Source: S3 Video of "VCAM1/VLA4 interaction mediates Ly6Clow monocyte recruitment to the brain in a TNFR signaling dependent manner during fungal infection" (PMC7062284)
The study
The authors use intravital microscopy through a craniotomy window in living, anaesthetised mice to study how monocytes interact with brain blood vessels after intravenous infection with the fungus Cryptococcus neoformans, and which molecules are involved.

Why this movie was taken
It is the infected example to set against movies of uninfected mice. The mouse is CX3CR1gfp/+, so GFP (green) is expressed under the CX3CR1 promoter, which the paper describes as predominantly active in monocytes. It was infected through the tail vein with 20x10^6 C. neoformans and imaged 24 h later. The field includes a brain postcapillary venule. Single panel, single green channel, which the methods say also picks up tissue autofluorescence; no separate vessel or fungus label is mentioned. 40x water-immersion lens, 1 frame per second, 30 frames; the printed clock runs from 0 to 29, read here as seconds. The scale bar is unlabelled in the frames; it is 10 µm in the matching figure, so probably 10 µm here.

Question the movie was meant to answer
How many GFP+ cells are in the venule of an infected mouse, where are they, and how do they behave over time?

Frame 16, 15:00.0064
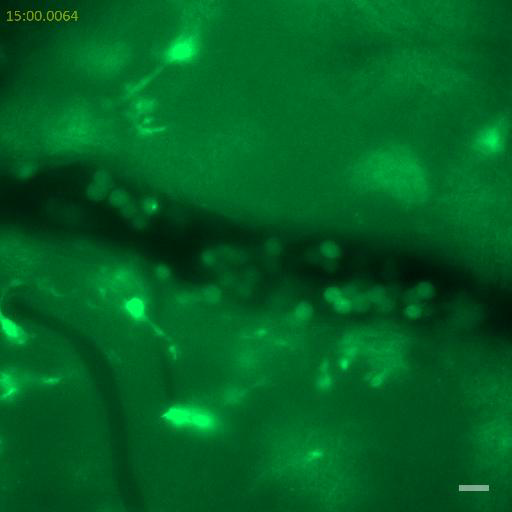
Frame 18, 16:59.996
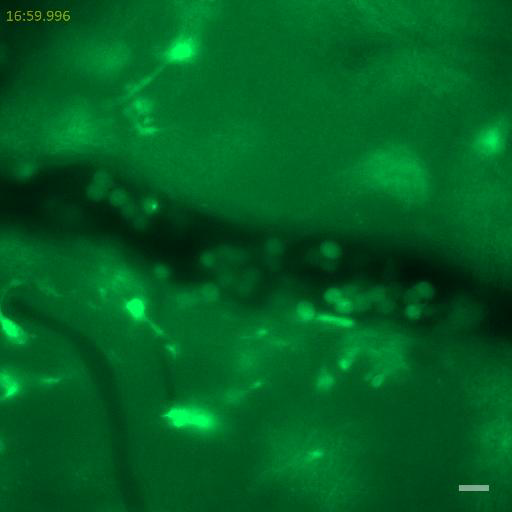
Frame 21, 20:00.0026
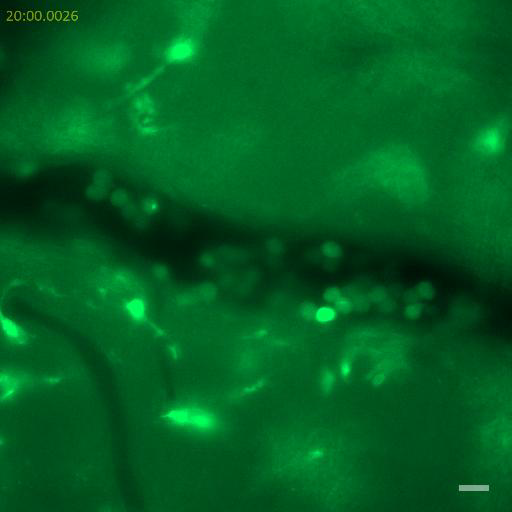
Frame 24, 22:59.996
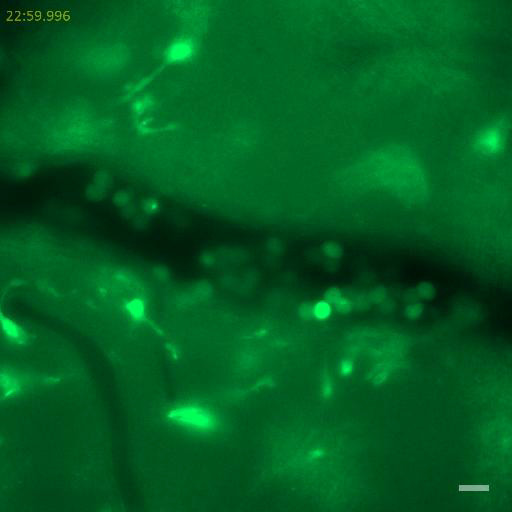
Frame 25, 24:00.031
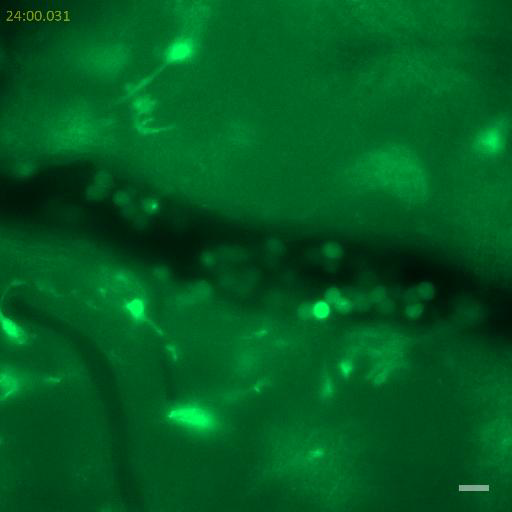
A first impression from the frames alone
A bright GFP+ rod appears within one minute and takes about five minutes to round up. Seen: nothing is at this site in frame 17. A rod about 12 µm long and 2-3 µm wide (if the bar is 10 µm) lies there in frame 18, then shortens, thickens and brightens each minute until it is a sphere about 5.5-6 µm across by frames 22-24. The end beside the round neighbour stays nearly fixed while the far end draws in. Known: leukocytes squeezed through capillaries become sausage-shaped and then recover. Inference: this is one whole cell that was moulded by a narrow vessel and delivered to the venule margin. Minutes of visible relaxation suggest a stiff or viscous cortex, or a cell leaving a capillary mouth gradually. If so, some wall-associated cells in infected venules may arrive from side capillaries rather than by tethering and rolling from the main flow.

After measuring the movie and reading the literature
Rod-shaped blood cell rounds up beside vein wall
In one infected mouse, one bright immune cell appeared as a thin rod at the edge of a brain venule, rounded into a ball over about five minutes and was gone within ten; why it was rod-shaped was not tested, but its rounding is ordinary for a soft cell.

This is one cell in one movie, and the cause of its shape is untested: there is no plasma label, no z-stack and no uninfected comparison at the same frame rate. No capillary shadow is evident at the site.

What is seen is clear. The lower venule margin is empty in frame 17; in frame 18 a sharp rod lies there. Taking the bar as 10 um, it is about 14 um long and 3 um wide, with nearly constant width. Over the next five frames it shortens and thickens into a sphere of about 6.5 um. The clock counts minutes, so this takes about five minutes. Aspect ratio falls from 4.1 to about 1 with a time constant of 1.5 min, although width alone fits a slower 3.3 +/- 1.0 min.

Total fluorescence in a fixed box is complete when the rod appears and does not rise; it falls 9-26%, partly through clipping. A tighter mask rises by about a quarter, and modelled volume by 1.7-fold. Conservation is therefore approximate, but several-fold growth is excluded and a gradual rise into focus is unlikely. The tissue does not drift.

Two details change the story. The sphere drifts slightly toward the lumen and vanishes between frames 27 and 28, with no comparable cell appearing elsewhere: a ten-minute visitor, not a lasting recruit. And in frame 18 a fainter extension overlaps the round neighbour and is gone a minute later, so the near end was not wholly fixed.

The shape change is ordinary. In S9, one monocyte already inside a venule goes from aspect ratio 2.5 to about 1.2 with a time constant of 1.7 min. T cells expelled from micropipettes round up in 1-2 min when naive and 3-5 min when activated. No specially stiff cell is needed.

The origin is inferred. A uniform 3 um cylinder looks capillary-moulded, and the paper reports rod-shaped monocytes in capillaries. Against this, no approach is seen, the rod lies nearly along the wall, and none of five other movies shows a rod arrival. Moulding in a narrow vessel (about 45%) is barely ahead of stretching or crawling along the wall (about 42%).

The source paper shows the ingredients but, in what I read, not this event. It is a neat example of known cell mechanics. Plasma dye and 5-10 s stacks would show whether a capillary opens here.

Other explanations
1. Luminal arrival from the main stream, stretched along the wall by flow or crawling, then rounding (about 42%). For: S9 (1 cell) rounds with a similar time constant in a venule; rod nearly parallel to wall; sudden arrival and departure. Against: S9 begins at aspect ratio 2.5, not 4.1; the S3 rod is unusually uniform in width. S9's history before frame 1 is unknown.
2. Flattened adherent cell seen edge-on, rounding before detachment (about 7%). For: it leaves soon after rounding; modelled volume would be too low for the rod if it were a cylinder. Against: a 12-14 um disc seen edge-on should be deep and bright in a wide-field-like image, but the rod is dimmer than the sphere and box signal is not higher than 1.1-1.4 times the sphere's clipped value; it was absent a minute before.
3. A rod rotating end-on or rising into focus (about 3%). Against: width doubles from 3.1 to 6.4 um; edges are sharp from frame 18; signal is complete at once. No z-stack exists to exclude it.
4. Motion smear or camera artefact (<1%). S5 frame 2 shows what looks like a one-frame streak, but the S3 object shortens over six frames, is narrower than the sphere, and the tissue does not drift.
5. Perivascular or microglial cell (<3%). Arrival and loss within one frame do not fit.

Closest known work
Nearest: PMC7062284 (opened, source): rod-shaped monocytes in brain capillaries and one elongated cell rounding in a venule; it does not show or discuss arrival of a rod at a venule margin. What is left as new is only this one event joining the two.
PMC10225623 (opened, keyword passages): T cells expelled from a micropipette recover a round shape in 1-2 min (naive) or 3-5 min (activated), and T-cell mechanics resemble a monocyte line; same process and time scale, but in vitro and T cells. It cites passive neutrophil recovery work, not opened.
PMC4778142 (opened, keyword passages): HL60 cells recover fully after a narrow constriction; in vitro.
PMC6008471 (opened, keyword passages): leukocyte adhesion is maximal near the capillary-to-postcapillary-venule transition and wall adhesion peaks just after an expansion; arrival from capillaries is an established idea, without single-cell rounding.
PMC5742122 and PMC5332504 (opened, keyword passages): patrolling or crawling monocytes and eventual detachment; no rod-to-sphere arrival in what was read.
PMC3898614 (not opened, abstract only): Ly6Clow monocytes are enriched in capillaries.

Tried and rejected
Motion blur, drift, repeated frames and refocusing. Seconds-scale reading of the clock (rejected). Several-fold growth in signal or volume (rejected; the modelled volume does rise 1.7-fold). The frame-27 volume (204 um3) is unreliable because the cell nears the crop edge and its threshold changes. Looking for the cell elsewhere before and after (none found). Side-capillary shadow in mean and SD images (none evident). Automatic wall fits failed near adherent cells, so wall angle is approximate. S9's summed signal is clipped and was not used for conservation; its frames 55 and 67 measure larger, overlapping objects and were not used.

